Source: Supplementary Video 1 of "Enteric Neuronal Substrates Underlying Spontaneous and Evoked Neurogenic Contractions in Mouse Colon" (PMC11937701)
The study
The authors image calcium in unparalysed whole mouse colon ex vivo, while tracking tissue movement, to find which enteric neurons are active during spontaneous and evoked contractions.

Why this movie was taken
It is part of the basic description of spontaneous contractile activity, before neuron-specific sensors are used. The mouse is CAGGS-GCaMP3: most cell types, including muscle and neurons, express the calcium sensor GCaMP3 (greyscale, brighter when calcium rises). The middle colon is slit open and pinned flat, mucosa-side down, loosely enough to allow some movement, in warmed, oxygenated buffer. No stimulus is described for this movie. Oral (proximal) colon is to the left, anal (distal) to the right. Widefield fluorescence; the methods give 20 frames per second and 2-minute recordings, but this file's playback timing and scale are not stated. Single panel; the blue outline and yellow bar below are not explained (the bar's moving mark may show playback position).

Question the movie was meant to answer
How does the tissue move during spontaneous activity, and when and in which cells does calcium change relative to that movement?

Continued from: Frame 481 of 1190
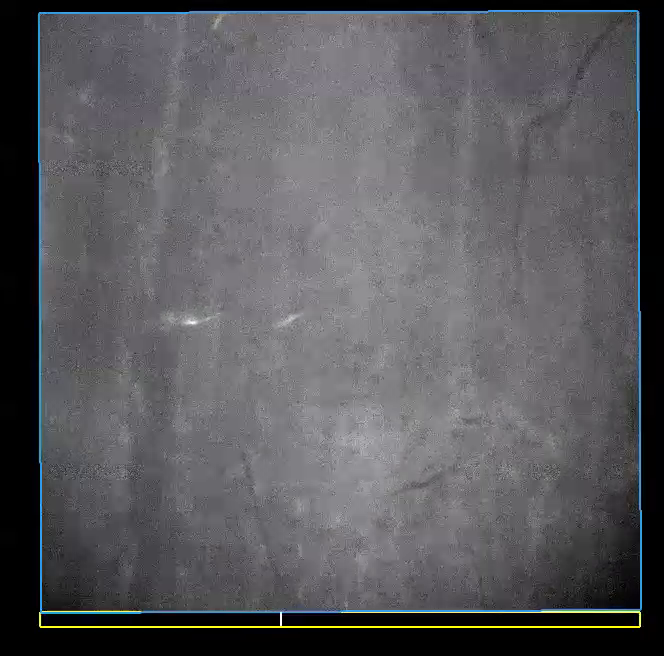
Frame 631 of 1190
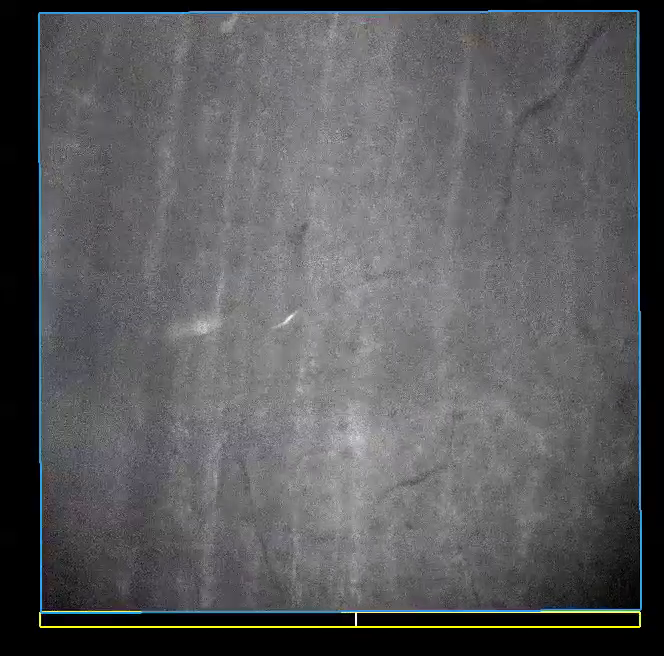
Circular muscle keeps its rhythm, firing a volley about every 43 frames, near frames 505, 549 and 595, with another beginning now. In the clearest one, the bundle pair beside the oral spindle-like cell lights first, mid-wall bundles follow within a few frames, and oral-margin bundles follow after that. Excitation therefore spreads both ways from that oral region, as a local pacemaker in interstitial or muscle cells would allow.

The strand beside the anal vessel branch keeps a slightly faster rhythm, near frames 495, 531, 571 and 607. It first leads the oral pair, slips until the two fire nearly in opposition, and then follows it. Two rhythms sliding past one another suggest separate, weakly coupled pacemakers rather than one travelling wave. Its neighbouring vessel stays sharp throughout, so defocus does not explain it.

The wall sways by about 1% of the field, and near frames 540 and 625 oral landmarks move anally while mid-wall vessels move orally, closing their spacing by a few percent. Slight longitudinal shortening is possible, although tilt or sliding layers could contribute. Ganglion cells remain too indistinct to judge.

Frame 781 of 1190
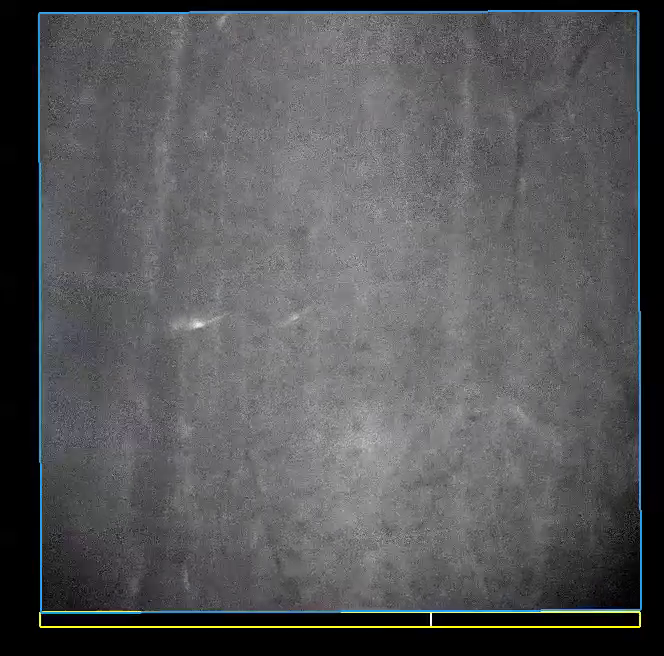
The circular muscle continues its regular volleys, peaking near frames 638, 681, 724 and 766, and is quiet between them. Each one recruits the oral bundle pair, mid-wall bundles and then the oral margin. Meanwhile the anal strand, which fired about ten frames after the oral pair at the start, now fires with it. The two ends have therefore drifted into step, as weakly coupled pacemakers with slightly different periods would.

Mid-wall bundles brighten more strongly in the first and third volleys than in the second and fourth. Around the stronger ones, oral landmarks move anally and mid-wall vessels orally, closing their spacing by a few percent. More muscle cells reaching threshold could both brighten the bundles and shorten the wall a little, but tilt into better focus could produce part of this pattern.

The thin oral vessel remains visible through both volleys and lulls, so the volleys are probably real calcium changes. Interstitial cells could pace them; bursts of motor input could also do so. At the end the wall is between volleys, not subsiding. Ganglion cells cannot be judged.

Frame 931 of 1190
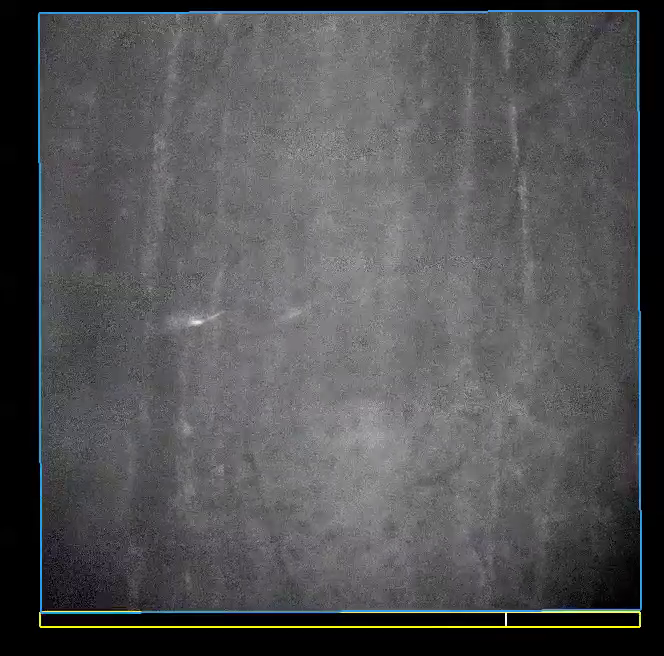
The circular muscle keeps firing regular volleys, near frames 810, 853 and 896, and the oral bundles take part fully in each. The pair beside the thin oral vessel reaches similar brightness every time, so neither its pacing nor its recruitment is failing. In the first volley the pair lights slightly before mid-wall bundles, whose fine wavy segments persist last before silence returns.

The anal strand begins the interval in step with the oral pair, then fires a few frames earlier with each cycle. Its flare now comes while the oral pair is still silent, as expected if the anal rhythm is slightly faster and is pulling ahead. That strand continues straight around the gut past the point where its neighbouring vessel turns away, favouring circular muscle over vessel-wall cells.

The first volley is strongest mid-wall and is accompanied by slight convergence of landmarks along the gut; the others produce little visible shortening. Vessels remain visible through flares and lulls, so defocus is unlikely to explain the rhythm. Ganglion cell firing remains unresolved.

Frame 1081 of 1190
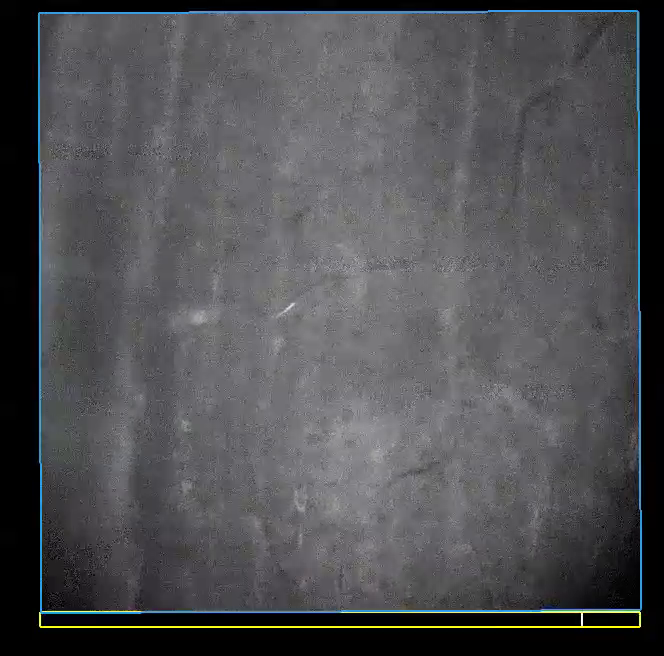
The circular muscle fires four more volleys, and they now tend to start at the anal end. The anal strand leads the oral pair by about 10 frames at first and about 16 at the end. In the last volley the anal strand brightens first, then mid-wall bundles, then the oral pair, and the oral margin last. A spread in the oral direction would arise if the slightly faster anal pacemaker has begun to lead its neighbours, though separate rhythms with a fixed delay would look the same.

The second and fourth volleys are again the strongest mid-wall, and landmarks then draw 2–3% closer along the gut, so these volleys may do a little mechanical work; tilt could contribute. Both neighbouring vessels remain visible, so defocus alone is unlikely to cause the rhythm.

Two rounded clusters in an oral row, probably ganglion cells, stay visible between volleys and do not flash in step with the muscle. A small ring with a short circumferential tail now remains where a mid-wall strand has just fired, so it is probably the last active part of that bundle, although a ganglion cell with a dark nucleus is possible.

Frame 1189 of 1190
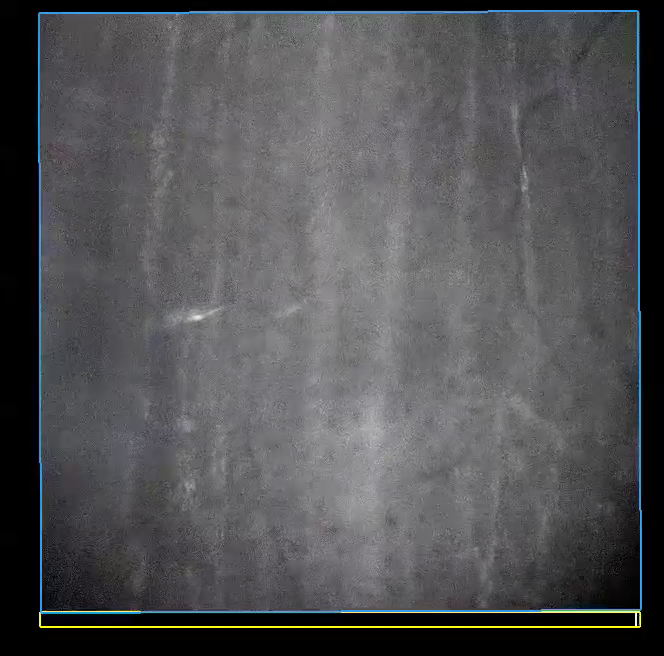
The circular muscle ends in a repeated anal-to-oral sequence. The strand beside the anal vessel branch fires near frames 1095 and 1137, mid-wall bundles about 10 frames later, the oral pair about 18 frames after the anal strand, and the oral margin last. What could look like alternation between the two ends is therefore one order of firing, repeated each cycle. The anal strand is bright again now, with mid-wall bundles beginning and the oral pair still faint, so another sequence is starting. The delay between ends has stopped growing, which suggests that the anal and oral rhythms have locked together. Coupled pacemaker cells could do this; patterned motor input remains possible.

Both vessels remain discernible, so these are probably real calcium changes. The small ring and tail fade, then the same place lights as a short strand during the volley, favouring a muscle bundle over a ganglion cell. The oral-row ganglion clusters stay visible without flashes in step with muscle.

Landmarks barely move, so the wall ends with rhythmic but mechanically weak muscle activity, unlike the coordinated early contraction. What recruited that contraction remains unresolved.

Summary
The colon wall pairs circular and longitudinal muscle with ganglia lying in rows around the gut. Times are frame numbers because the playback rate is unstated. At rest, circular bundles fire brief volleys (near 50 and 97) and longitudinal strands flash. Longitudinal muscle then brightens across the wall (115–121) as the sheet moves anally by nearly a fifth of the field. Circular muscle follows, anal bundles before oral ones (121–139), and the sheet turns back orally (129–178). Circular muscle shortens the wall by roughly 14–16% between 133 and 257, evenly across the field; longitudinal shortening is smaller, about 5–6%, and reverses from about 193. Muscle calcium holds near a plateau (145–163), rises again from 165, peaks around 203–211 as the sheet moves anally, then falls while circular shortening creeps on. A ripple of about six frames rides on the contraction. The wall relengthens around the gut, mainly from about 290 to 500. From about 380 to the end, circular bundles fire a volley about every 43 frames with little movement. Excitatory motor neurons or myogenic pacing could have driven the contraction; this movie does not separate them.

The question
Largely answered for muscle, not for neurons. The unstimulated wall moves anally, then orally with rotation, then anally again. Longitudinal calcium rises with the first anal movement; circular calcium rises as that movement ends and reverses, and strong circular shortening coincides with it. Calcium stays raised through most of the shortening, but after about 213 shortening continues slowly while calcium falls, as expected if force outlasts calcium. Later volleys produce at most a few percent of movement, so calcium activity need not produce visible contraction. Ganglion cells are clearest around 151–169, but they brighten largely together as the plexus enters focus and show no distinct flashes. A companion recording from this study, with the sensor in cholinergic neurons only, shows the same anal-then-oral movement, and its caption describes different neurons active in each phase; here muscle signal and focus hide whether neurons lead muscle.

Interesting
First, oral and anal circular bundles keep separate rhythms. The anal strand cycles about every 40 frames and oral bundles about every 43; they slide past each other, fall into step near 765–810, and end with the anal strand leading by about 18 frames. Weakly coupled pacemakers could explain this. Confidence is high for the rhythm and drift, low for the cause. Tetrodotoxin, then gap-junction or ANO1 blockers, would test it.

Second, two rhythms coexist. If this file spans a 2-minute recording, the volleys recur about 14 times a minute, near the 15 of submucosal interstitial cells (PMC7806270), and the ripple is near 1.7 per second, close to the 2 Hz firing of myenteric neurons in motor complexes (PMC7418536). Confidence in both rhythms is good, in the match low until the time base is known. Muscle and neuron sensors recorded together, with tetrodotoxin, would test it.

Third, from about 640 to 1071, most alternate volleys are stronger mid-wall and coincide with slight convergence along the gut. This could be stronger recruitment, or tilt into focus. Confidence is moderate for the pattern, low for cause; multilayer tracking would decide. Separately, a tapered oral cell stays bright without following muscle. It could be perivascular, immune or interstitial, or autofluorescent; spectral controls and immunostaining would identify it.

